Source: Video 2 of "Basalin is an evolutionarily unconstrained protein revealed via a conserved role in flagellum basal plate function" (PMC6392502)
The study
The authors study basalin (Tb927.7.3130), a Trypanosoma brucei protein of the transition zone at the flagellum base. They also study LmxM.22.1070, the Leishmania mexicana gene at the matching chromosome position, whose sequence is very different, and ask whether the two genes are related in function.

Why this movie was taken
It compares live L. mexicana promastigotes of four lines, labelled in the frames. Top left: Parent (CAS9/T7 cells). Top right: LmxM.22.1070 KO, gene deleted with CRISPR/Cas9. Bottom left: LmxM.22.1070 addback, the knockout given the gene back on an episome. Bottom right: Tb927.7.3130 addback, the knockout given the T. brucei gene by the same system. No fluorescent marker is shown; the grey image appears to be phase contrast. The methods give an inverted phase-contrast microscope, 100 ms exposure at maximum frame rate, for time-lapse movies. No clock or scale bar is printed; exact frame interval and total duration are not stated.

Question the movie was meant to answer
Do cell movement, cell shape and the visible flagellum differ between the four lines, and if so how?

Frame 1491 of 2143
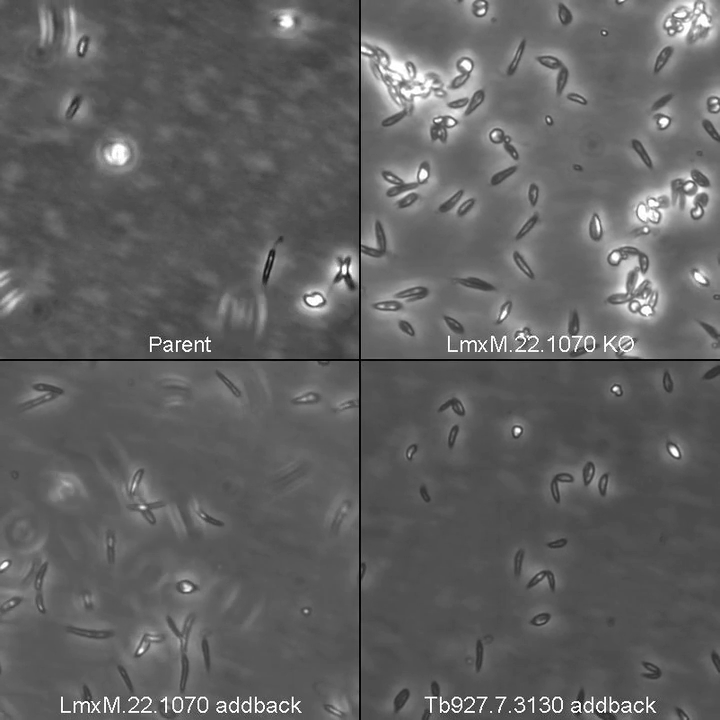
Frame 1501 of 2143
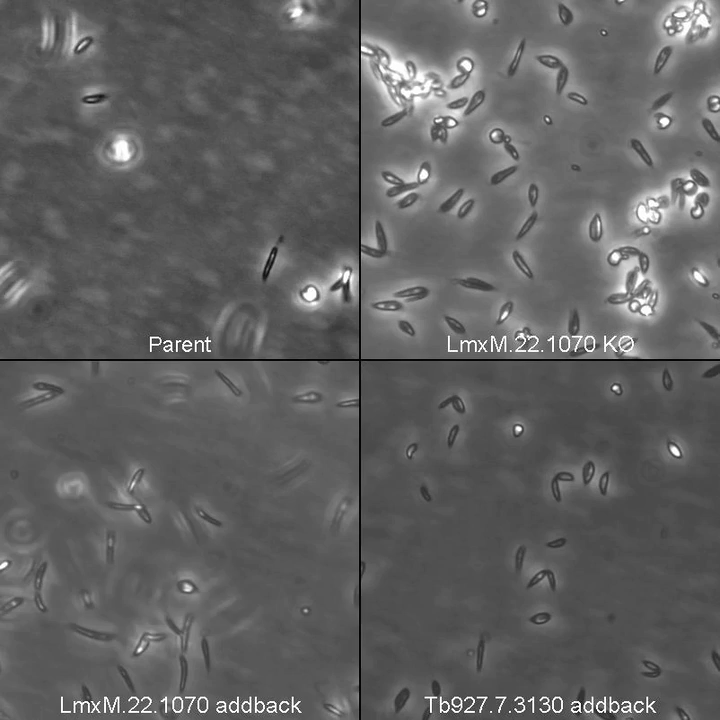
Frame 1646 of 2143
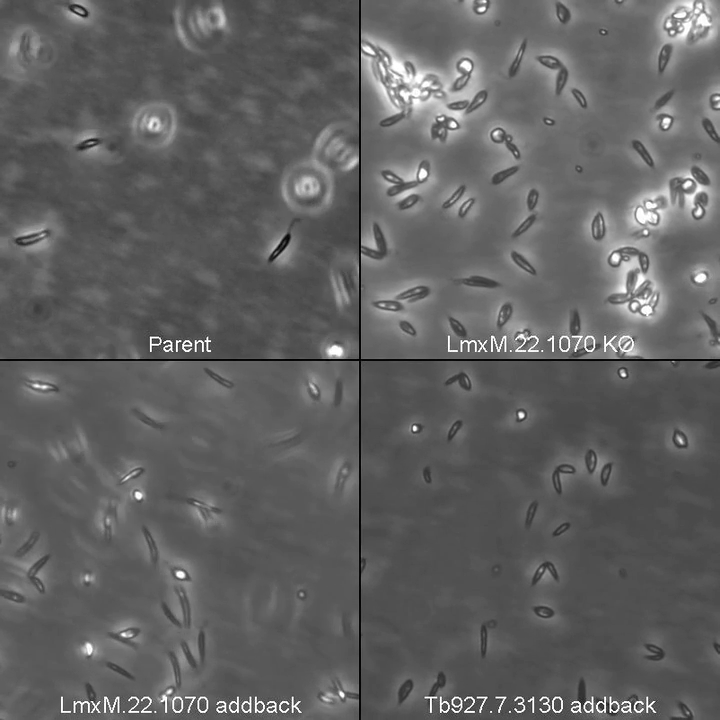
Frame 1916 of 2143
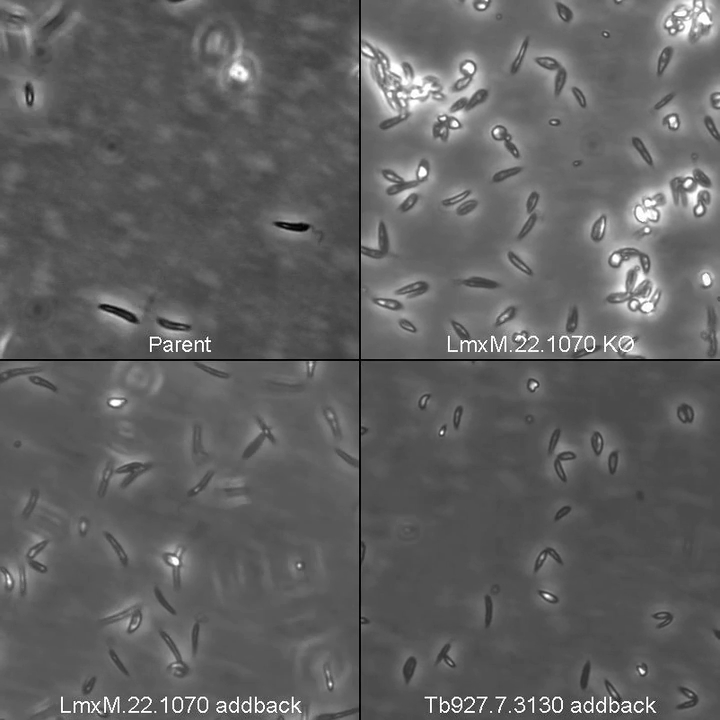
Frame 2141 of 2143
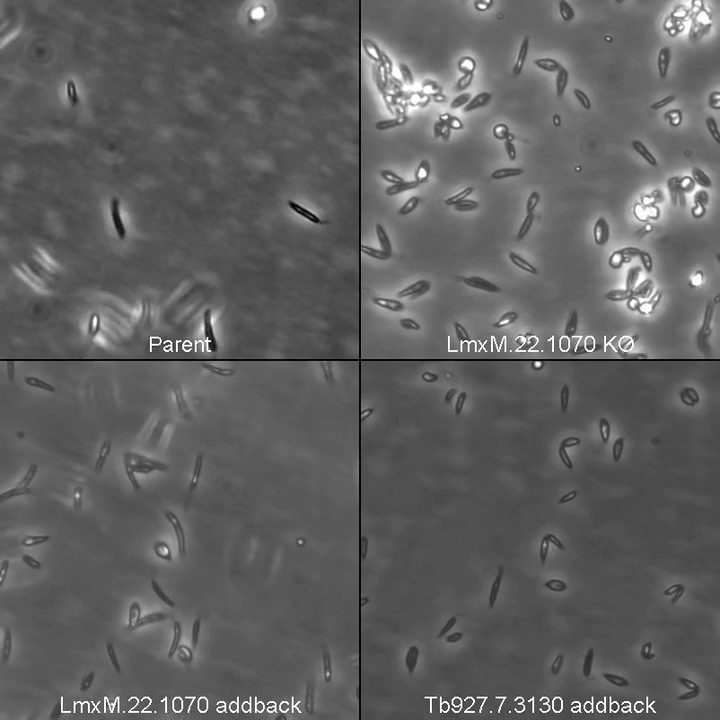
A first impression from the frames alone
One parent cell reverses its turning sense across a cell-cell crossing, with its flagellar bend on the opposite side. Seen: the cell curves counterclockwise up to about 1916, overlaps a neighbour around 1957, then turns clockwise by 2141. Its thin flagellum leads and is bent to the cell's left before contact and to its right after. Established: near-surface circling is often attributed to body rotation beside a wall, which should fix one sense for a given wall and beat. Inference: the sense here follows the side of the static flagellar bend, so it can flip, either by a half-roll of a curved cell or by a change in beat asymmetry. Contact may be the trigger or a coincidence.

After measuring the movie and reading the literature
Swimming Leishmania cell flips over and turns back
A slightly bent Leishmania cell that was curving left appears to have rolled onto its other side while sliding across a neighbour and then curved right, and two other cells in the same movie show similar flips without any touch.

First, what could not be done. Nothing in this movie measures roll directly, the beat is too fast for the camera, and my automatic search for cell contacts missed crossings visible by eye, so there is no flip rate with and without contact.

A Leishmania promastigote is a slightly bent rod pulled by a flagellum at its front. Lying flat without spinning, it should curve to one side. The first reader saw one parent cell curve one way, cross a neighbour, then curve the other way.

That observation holds for this one cell. It turned counterclockwise at +0.56° per movie frame before the crossing and clockwise at -0.71° after it. Its flagellum lay to its left until frame 1917, ran straight ahead around 1949-1957, then lay to its right. The cells did not trade places: their flagella point in opposite directions through the overlap. One amendment: the counterclockwise turn continues during contact, and the net reversal comes about 20 movie frames after the cells part.

The body's slight curve serves as a roll marker. It inverts during the overlap, from -0.88±0.12 to +1.08±0.34, and stays inverted, whichever of five thresholds outlines the cell. A changed beat alone should leave the body curve in place; a half-roll mirrors curve, flagellum and turn together. I put the half-roll at 80%. That the body is rigid, and that bend side steers the cell, are inferred.

The neighbour inverted its curve and turn too, but its curve soon reverted, so it may have been bent rather than rolled.

Contact as the cause is weak. Of three crossings I could read, one produced a flip and two did not. Two other cells flipped without contact: one at 1077-1213 passed through an edge-on view and reversed its turn with nothing touching it, and one at 97-253 alternated sides. These were picked after seeing their tracks. Against flipping being common, two long circlers kept one sense throughout, and of five tracks where the test could be computed one kept the same turning sense with either curve.

The source paper uses this video only to show paralysis of the knockout; Figures 8-10 and Figure 9 supplement 1 contain no swimming paths. The mechanism is known in mouse sperm, where circling sense follows the upward side and sparse rolling reverses it. L. mexicana is already reported to roll and to swim curved paths. What remains new is one example in Leishmania at a crossing. The next test is to count flips with and without crossings in fast, dense movies, using body curvature as the marker.

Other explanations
1. Changed beat asymmetry without roll (about 10%): predicts an unchanged body curve; the curve inverts. Reported fixed polarisation of L. mexicana asymmetric beats (PMC7595685) is indirect, as it concerns base-to-tip beats.
2. Neighbour or flagellum bends the body (about 7%): predicts relaxation after contact. A stayed inverted for over 130 movie frames after separation, though weaker at 2109-2141. B's curve does revert, so for B bending, or a second roll, cannot be excluded.
3. Identity swap (about 2%): opposed by flagella followed through the overlap, every 4th movie frame.
4. Splice, drift or encoding artefact (<1%): splices lie outside the window.
5. One wall-imposed circling sense: most Parent tracks with a clear net turn are clockwise, including circlers of -710° and -968°. A bias from wall, shape or sampling is possible and this counts against free flipping as common behaviour: the two long circlers kept one sense throughout. Cell A before contact is the clearest counterclockwise arc.

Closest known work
Nearest: PMC4354980 (passages opened; mouse sperm). Non-rolling sperm circle in a sense set by which side faces the viewer, in more than 50 cells without exception; sparse spontaneous rolling abruptly reverses it. Same mechanism, different cell. Left as new: one example in Leishmania at a cell crossing, with the body curve as roll marker.
PMC6737910 (passages opened): in a few L. mexicana cells the beat plane rotates from near-parallel to near-perpendicular within a 4.75 s video; one example is shown 0.7 s apart. Same rolling; no turning-sense reversal in passages read.
PMC8238501 (passages opened): L. mexicana body roll near 1 Hz; helical tracks without chirality bias and no handedness switches within any track. A half-roll need not change 3D handedness, so not a direct conflict.
PMC5308837 (passages opened): L. mexicana swims curved paths and did not rotate about its long axis on the timescale filmed (n=6); this speaks against rolling as frequent. Body curvature can bend a path into a circle.
PMC7595685 (passages opened): fixed polarisation of asymmetric beats; some cell bodies slightly curved, relation to flagellar structures unknown.
PMC6333917 (passages opened): wall hydrodynamics; no cell-cell crossing in passages read.
Seven searches returned no title or abstract on collision-linked flipping in Leishmania.

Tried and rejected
Automatic contact detector: void, missed known crossings. Automatic linking through the crossing: swapped A and B. A universal rule linking curve sign to turning sense: fails, as clockwise cells occur with either sign. Within-track rate by curve sign, computable for 5 tracks: opposite turning for 4 (929-1013, 709-1105, 1077-1213, 1737-1841) and the same sense for 1 (893-1029); of the 4, only 1077-1213 was confirmed as a clean contact-free swimmer, 709-1105 is stuck (6 px net advance), 929-1013 was not inspected closely, and 1737-1841 flips near a bright out-of-focus cell with curve and turn out of step. Cell 97-253 fell outside that test and rests on the montage. Cell 493-589 flips with close neighbours and was not counted. Crossing 1445-1521 unreadable. Addback tracks mostly stationary, no test.

